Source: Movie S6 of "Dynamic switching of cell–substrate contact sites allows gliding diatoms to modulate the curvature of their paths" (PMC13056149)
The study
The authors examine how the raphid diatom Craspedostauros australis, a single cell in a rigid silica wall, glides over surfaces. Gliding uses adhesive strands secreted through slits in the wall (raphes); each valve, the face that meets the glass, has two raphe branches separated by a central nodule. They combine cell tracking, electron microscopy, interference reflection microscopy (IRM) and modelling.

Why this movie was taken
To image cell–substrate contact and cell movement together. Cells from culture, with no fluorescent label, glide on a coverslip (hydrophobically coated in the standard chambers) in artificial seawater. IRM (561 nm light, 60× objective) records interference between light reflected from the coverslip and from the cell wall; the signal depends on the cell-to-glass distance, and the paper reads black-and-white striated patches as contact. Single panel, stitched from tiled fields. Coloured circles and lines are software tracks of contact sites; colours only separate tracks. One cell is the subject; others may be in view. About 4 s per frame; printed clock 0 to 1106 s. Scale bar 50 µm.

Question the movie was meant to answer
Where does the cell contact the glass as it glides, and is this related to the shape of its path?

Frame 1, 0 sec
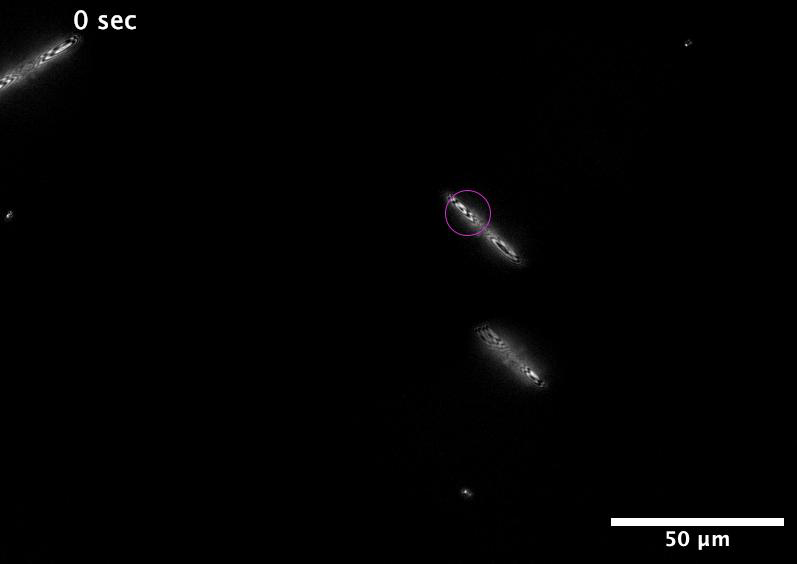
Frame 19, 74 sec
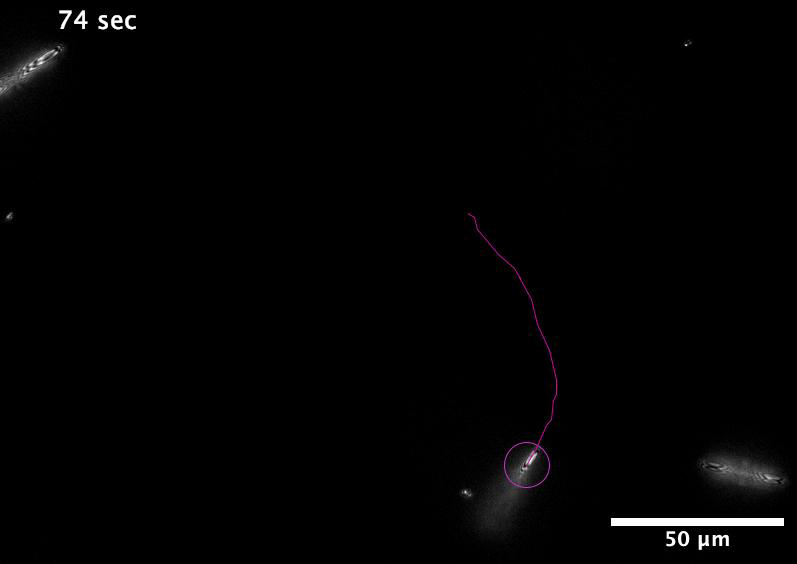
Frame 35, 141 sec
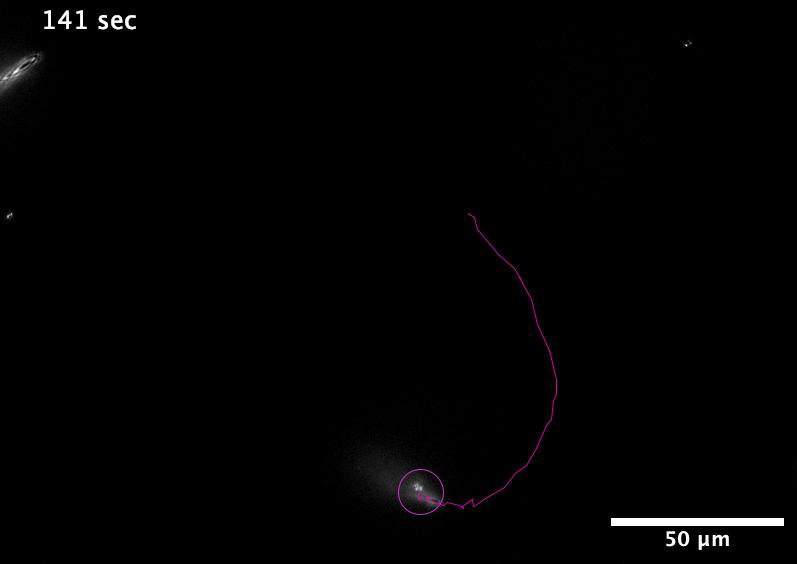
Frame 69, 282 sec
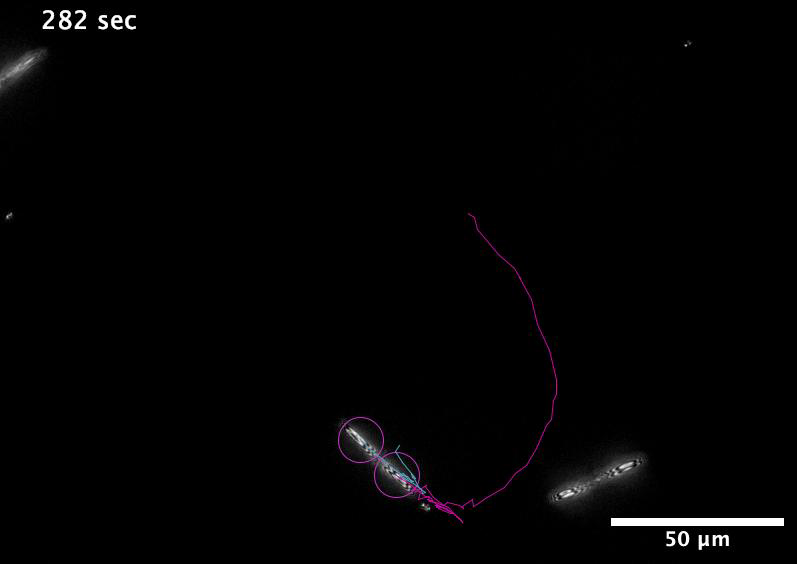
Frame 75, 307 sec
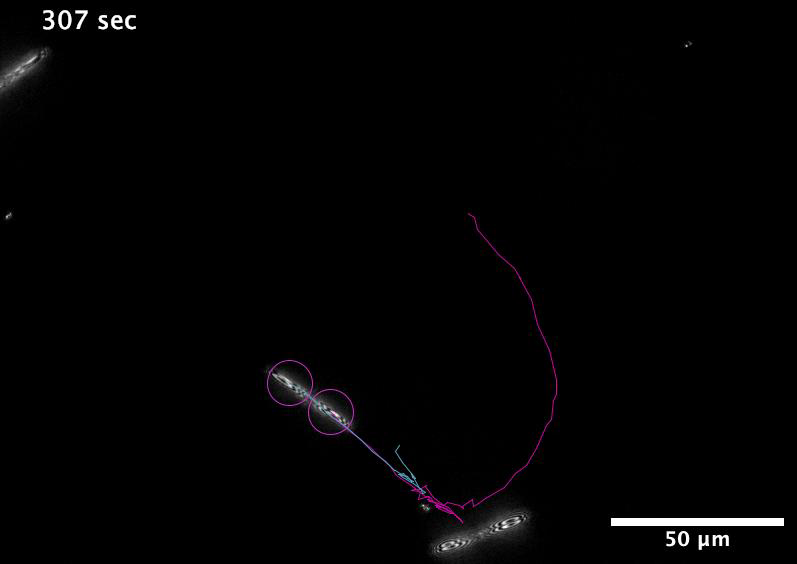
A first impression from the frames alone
The cell switches between two steering modes by lifting or landing its leading half: one grip allows turning, two firm grips hold it straight. Seen: with only the rear half showing a patch, the axis turned a net 500° or so clockwise in about 620 s. With both halves firmly striped, it turned less than 10° net in about 340 s. The same cell switches several times, so it acts as its own control. Turning starts or resumes at releases near 316, 361, 540 and after 794 s. It stops at landings near 166, 524 and 748 s. Inference: a rigid wall is free to pivot on one raphe branch and is held in line by two. Path curvature could then be controlled by pitching the body, without any change in raphe shape. IRM shows closeness, not force, and this is one cell.

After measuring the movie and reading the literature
Diatom turns on one grip, straight on two
In three of three filmed diatoms the body turned mainly while only one half touched the glass and kept its heading while both halves touched, which is already the main result of the source paper; turning had slowed or ended before the second half landed in about half of the landings, so landing is not always what stops it.

What counts against the wording comes first. The claim that turning stops when the front lands holds cleanly for one of the three landings named in S6. Over six landings in three cells, turning ran on until landing in two, had slowed or ended earlier in three, and slowed then reversed in one. Of six testable releases, two were followed by a clear start of turning.

The core pattern is nevertheless there. In Movie S6 the diatom's axis rotates a net 518 degrees clockwise in 578 s over four bouts with only the rear half striped, and a net -5 degrees in 328 s over four bouts with both halves firmly striped. Rest does not explain it: the cell stands still for 91 s on two contacts, but its last two-contact run covers about 116 um with 7 degrees of net rotation. The raw frames show the front half blurring out and returning.

The pattern repeats in both other contact movies, so in three of three cells. The S7 cell is straight on two contacts and makes 120-135 degree turning bouts on one, where the trailing half is the one lifted. The S8 cell is nearly straight on two contacts and turns first one way and then the other on one (first 311 frames only). Each of the three also spent 45-124 s on one contact without net turning. One contact therefore allows turning but does not by itself produce it.

The likely mechanism is that a rigid cell can yaw about one short contact and is held by two. That is inferred. IRM shows closeness, not force, frames are seconds apart, and nothing was manipulated, so cause and order remain untested. Active steering by pitching the body is not shown.

The central claim is the source paper's own. Fig. 4A-C plots this movie by contact number, Fig. 4D gives six cells (0.033 vs 0.002 per um), and SI Figs S5 and S7-S9 extend it, with five smaller cells in S8. It states that either raphe branch can let go. Pivoting of partly adhered diatoms about the trailing end was described for other species in PMC11962607. What remains is a small point, that one-contact pauses and slowing before landing exist, from few events and partly visible in Fig. 4C. The finding is real and already published, so it scores low.

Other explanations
1) Reverse order: straightening lets the free half settle. For: slowing before landing in 4 of 6, including S6 748 s and S7. Against: 2 of 6 landings come while turning is in progress (1.36 deg/s in S6; -0.97 deg/s in S8), and 2 of 6 releases precede turning. As a contributor 30%, as the whole cause 5%.
2) Common cause: low or unbalanced traction both frees one half and sets the turn. For: non-turning one-contact pauses in 3 of 3 cells. Against: nothing decisive, since IRM gives no force. 30% as a contributor.
3) Artefact of blurred halves, choice of frames or resting cells. For: blurred halves give a noisier axis, transition frames are left out and part of the two-contact time is still. Against: 518 deg far exceeds jitter, and 116 um of two-contact gliding gives 7 deg. 3%.
4) Collisions or flow. For: a neighbour crosses at frames 228-236. Against: most turning happens with no cell close. 3%.

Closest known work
PMC13056149 (opened; source): same claim, same cell, more cells, plus a model. Differs only in plotting path curvature of a contact site; I measured body-axis rotation and event order.
PMC11962607 (opened, passages; nearest other paper): defines Pivot as a partly adhered diatom rotating about its trailing end and mentions out-of-plane tilting; other species; no contact imaging in the passages read.
PMC11420354 (opened, passages): C. australis actin and myosin during gliding; no link of contact number to turning in the passages read.
PMC6992375 (search abstract only): IRM of gliding Myxococcus; similar method, different question.
Left as new: only the counts of non-turning one-contact pauses and of slowing before landing.

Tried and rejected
First circle detection missed faint circles; redone. In S6 the mask merged with neighbours at frames 174-180 and 228-264; those frames were replaced by circle-pair angles, interpolated or excluded. In S7 segmentation failed in frames 1-13 and 94-124; not used. In S8 the mask grows after about frame 311 and merges with other cells; not used, so its later switches (trailing-half lifts) are untested. Cross-correlation of contact and turning in S6 was broad (-0.43 at shifts of -3 and -2, -0.39 at zero) and cannot set order. My earlier wording '2 of 3 clean landings' for slowing first is withdrawn in favour of the full count of 6.

